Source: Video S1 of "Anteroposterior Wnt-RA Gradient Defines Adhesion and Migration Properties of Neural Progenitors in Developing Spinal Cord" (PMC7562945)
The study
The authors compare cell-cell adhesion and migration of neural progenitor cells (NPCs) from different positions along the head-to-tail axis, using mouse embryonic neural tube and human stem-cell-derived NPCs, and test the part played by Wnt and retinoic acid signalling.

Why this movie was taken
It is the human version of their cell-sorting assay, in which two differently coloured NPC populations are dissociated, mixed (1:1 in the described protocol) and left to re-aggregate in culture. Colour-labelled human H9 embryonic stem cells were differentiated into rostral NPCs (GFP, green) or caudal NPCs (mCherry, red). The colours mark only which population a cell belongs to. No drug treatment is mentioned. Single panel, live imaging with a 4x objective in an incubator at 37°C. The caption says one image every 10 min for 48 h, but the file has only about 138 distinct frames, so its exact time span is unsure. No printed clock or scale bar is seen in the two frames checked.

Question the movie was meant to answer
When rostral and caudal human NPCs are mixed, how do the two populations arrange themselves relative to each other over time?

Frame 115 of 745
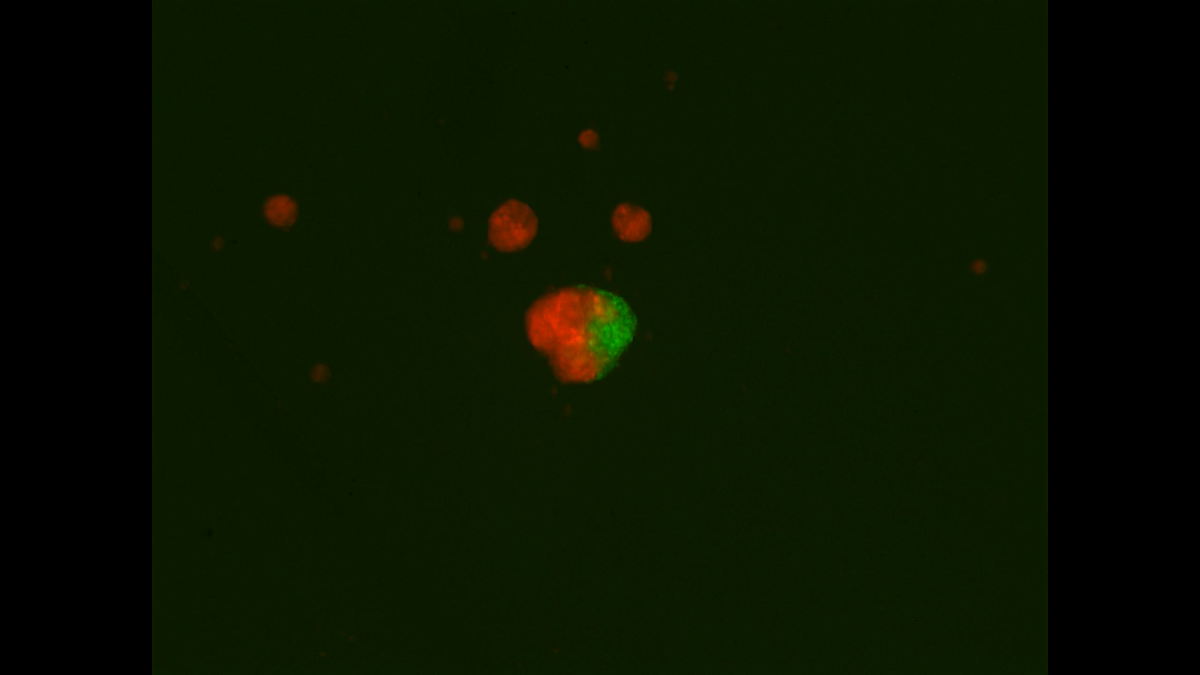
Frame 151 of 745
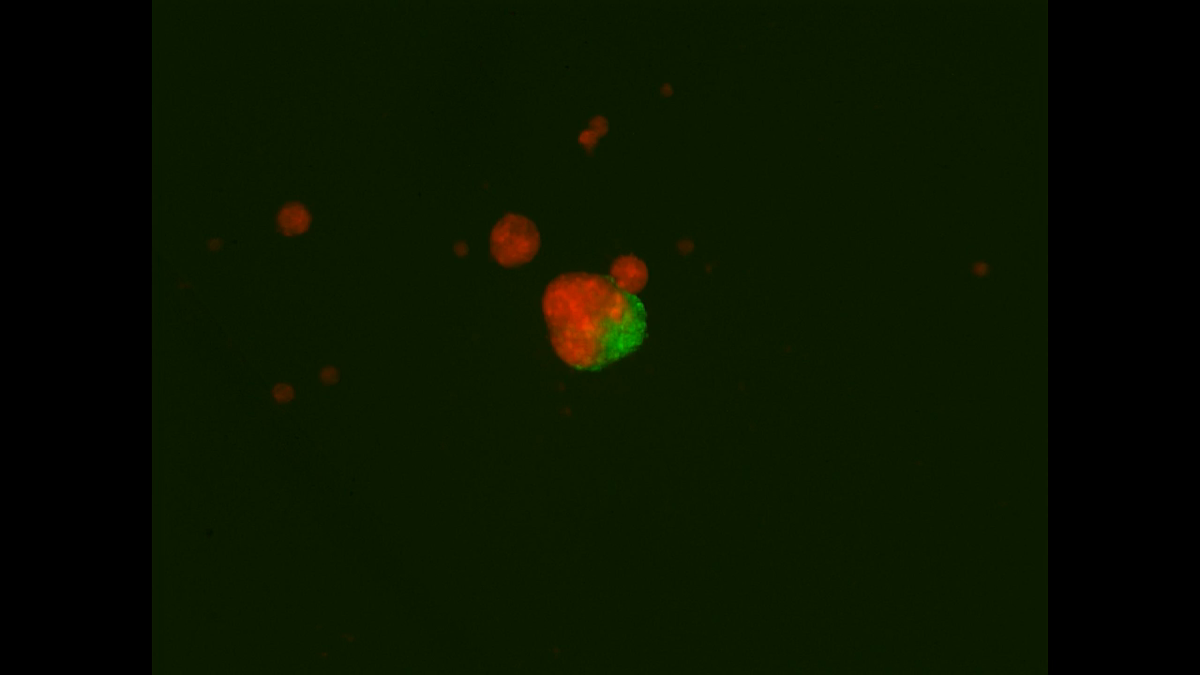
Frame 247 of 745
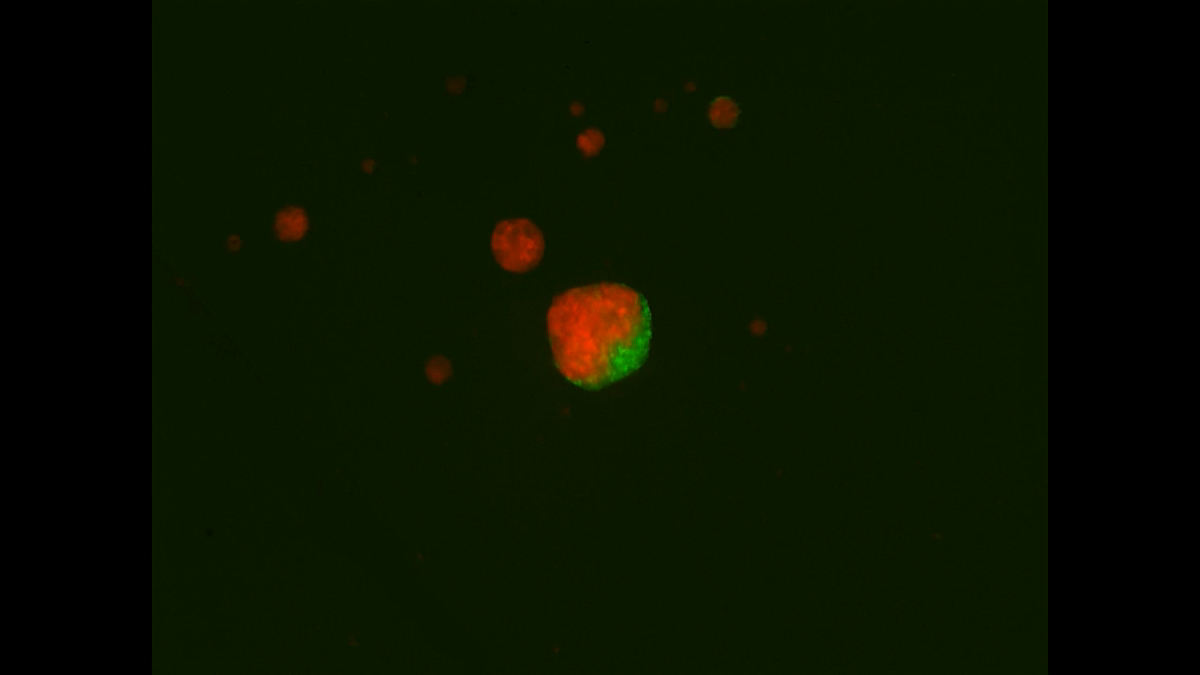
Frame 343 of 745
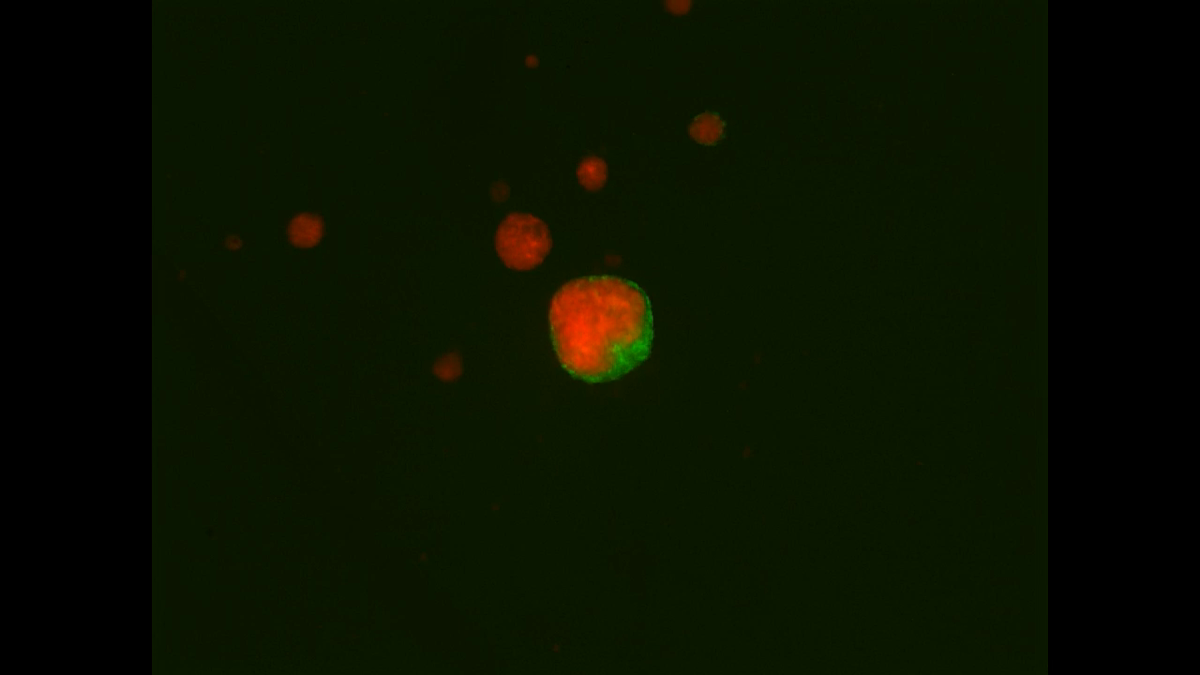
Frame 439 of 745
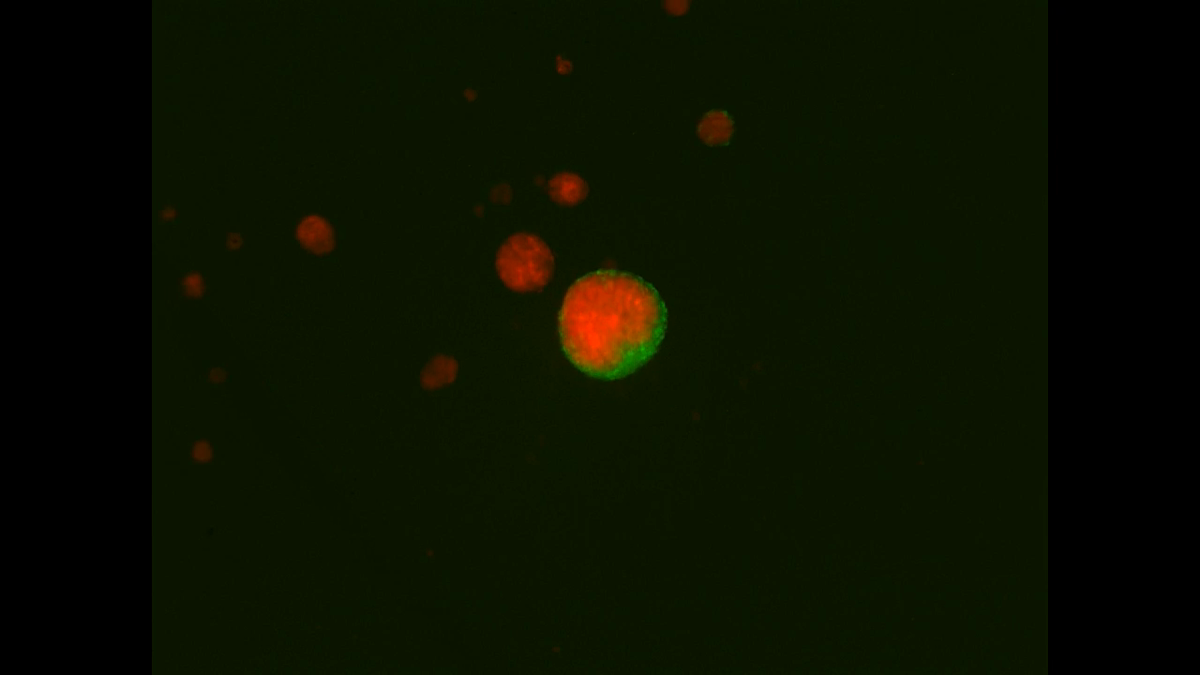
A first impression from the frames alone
A small caudal clump lands on the rostral crescent and disappears, possibly internalised through rostral tissue. Seen: the clump stays almost still from frame 1 to about 213. It then moves toward the main aggregate (234, 247, 256), touches the outer GFP-covered flank at 277, and no separate clump is visible there at 298. The notes do not describe this. It is a small natural test of sorting: caudal cells arriving on a purely rostral surface do not stay there as a visible mCherry patch. Inference: they may have passed through the rostral layer into the caudal core, as expected if caudal cells are more cohesive. Alternatives are that the clump slid above or below the aggregate, bounced away, dispersed or died.

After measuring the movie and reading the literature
Caudal clumps tuck inside rostral outline, stay visible
In this one movie, a small drifting clump of tail-type progenitors that landed on the green head-type side of a cell ball did not vanish but reappeared just inside the ball's outline, as two of three earlier clumps also did more slowly; flat images cannot say whether they went into the tissue or over it.

What cannot be tested comes first: this is one wide-field plane in one movie, so whether a clump lies in, above or below the rostral tissue is unknown. The other two movies are 2D scratch assays.

The event is real, its ending was misread. A small mCherry clump of caudal human progenitors stays almost still until about frame 223, drifts to the rostral (GFP) flank of the main aggregate and touches it at 271-277. It does not disappear. At 283 a red spot lies about 19 pixels further in, within the GFP outline. Red there gains 6832 units; the largest of 3128 control disk-steps is 2918. Pasting the clump into the same place adds 8009-8400, so 83% is recovered and 17% is unaccounted for. The spot then blends into the neighbouring red core; after about 295 the two cannot be told apart, and the local signal first halves and then rises. A later nearby spot came from elsewhere.

The same movie contains a better test: three small caudal clumps landing early on an almost pure GFP cluster. The fraction of red outside the GFP outline falls from 0.87 to 0.08 in one (frames 13-55), from 0.99 to about 0 in a second (7-31), and stalls at about half in the third. Including the late clump, 3 of 4 end within the outline, and 4 of 4 remain visible as red patches after landing. The first reader's rule, that caudal cells on rostral tissue do not stay visible, fails. The idea that they are taken in is neither shown nor excluded.

The two early clumps moved in gradually with their red kept, which favours uptake or rostral cells rounding over them. The late clump moved in one interval, no faster than it had been drifting, which favours rolling over the surface. I put the two at about equal odds. Immediate passage through to the core is unlikely, since at 283 the spot is still separate from it. A larger caudal clump that fused at 475-535 stayed a bulge with only a thin GFP lining at the end, so tucking in is not general.

The paper reports endpoints, caudal core in rostral shell (Fig. 1F-G, 2, 4), not these events. Coalescence with the higher-tension type inside is known elsewhere (PMC10403547). What is left is a description of four clumps: an ordinary step of sorting that needs 3D imaging.

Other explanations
1. Passage right through the rostral layer into the core within the 277-283 interval (strong form of the first reader's idea): about 10%. Against: at 283 the spot is separate from the core (red dip at x about 637) and still in the crescent; 0 of 4 clumps is seen crossing to the core in one step.
2. 'Caudal cells do not stay as a visible patch on rostral tissue': counted against, 4 of 4 stay visible after landing.
3. Exposed caudal tissue simply stays out: a larger caudal clump fusing at 475-535 remains a bulge for many images, with only a thin GFP lining by about 703-745; 1 event, on a thin GFP rim over caudal core. Together with lower left, this shows tucking in is not universal.
4. Slid past and left, bounced, dispersed or died: under 5%. 83% of red is recovered and the later spot is another object; the missing 17% could be masking of red under bright GFP by display clipping or partial loss, not resolved.
5. Artefact: under 3%. Repeats removed; registration shifts 0.5 px or less over 265-295; red unsaturated; top-right red loss is gradual.

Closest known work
Nearest opened: PMC10403547 (passages only): 3D time-lapse of segregating cells; homotypic domains coalesce and fuse, the higher-tension type ends inside. Same process; differs in cell types, optical sectioning, and no arrival of a free clump in the passages read.
PMC7562945 (source; passages, figures, supplements opened): same cells and endpoint; no individual clump events.
PMC7788919 (passages only): E-cadherin-high and -null ES cells sort, then the pattern reverses, with time-lapse; differs in system and in reversal.
PMC7387529 (search abstract only, not opened): spheroid fusion.
Left as new: only the description and timing of 4 small caudal clumps landing on rostral tissue in one movie. Six searches gave nothing closer; older non-open literature on tissue engulfment was not searchable here.

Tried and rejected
Re-emergence as the spot at 319: rejected. Aggregate deformation as the source of red gain: rejected. My first paste control read 6501 against a baseline that was already -1646 in that frame, so it overstated recovery; the corrected increment is 8009-8400. My first claim that rolling is 75% likely: lowered after a check. An automatic tracker of early clumps lost two of three or slid along the red edge, so boxes were set by hand; box sums for the late clump after 283 include core red and only the outside fraction is used. Size does not order the speed: the late clump (red 5270-6089 before landing) is faster than lower right (about 1300).

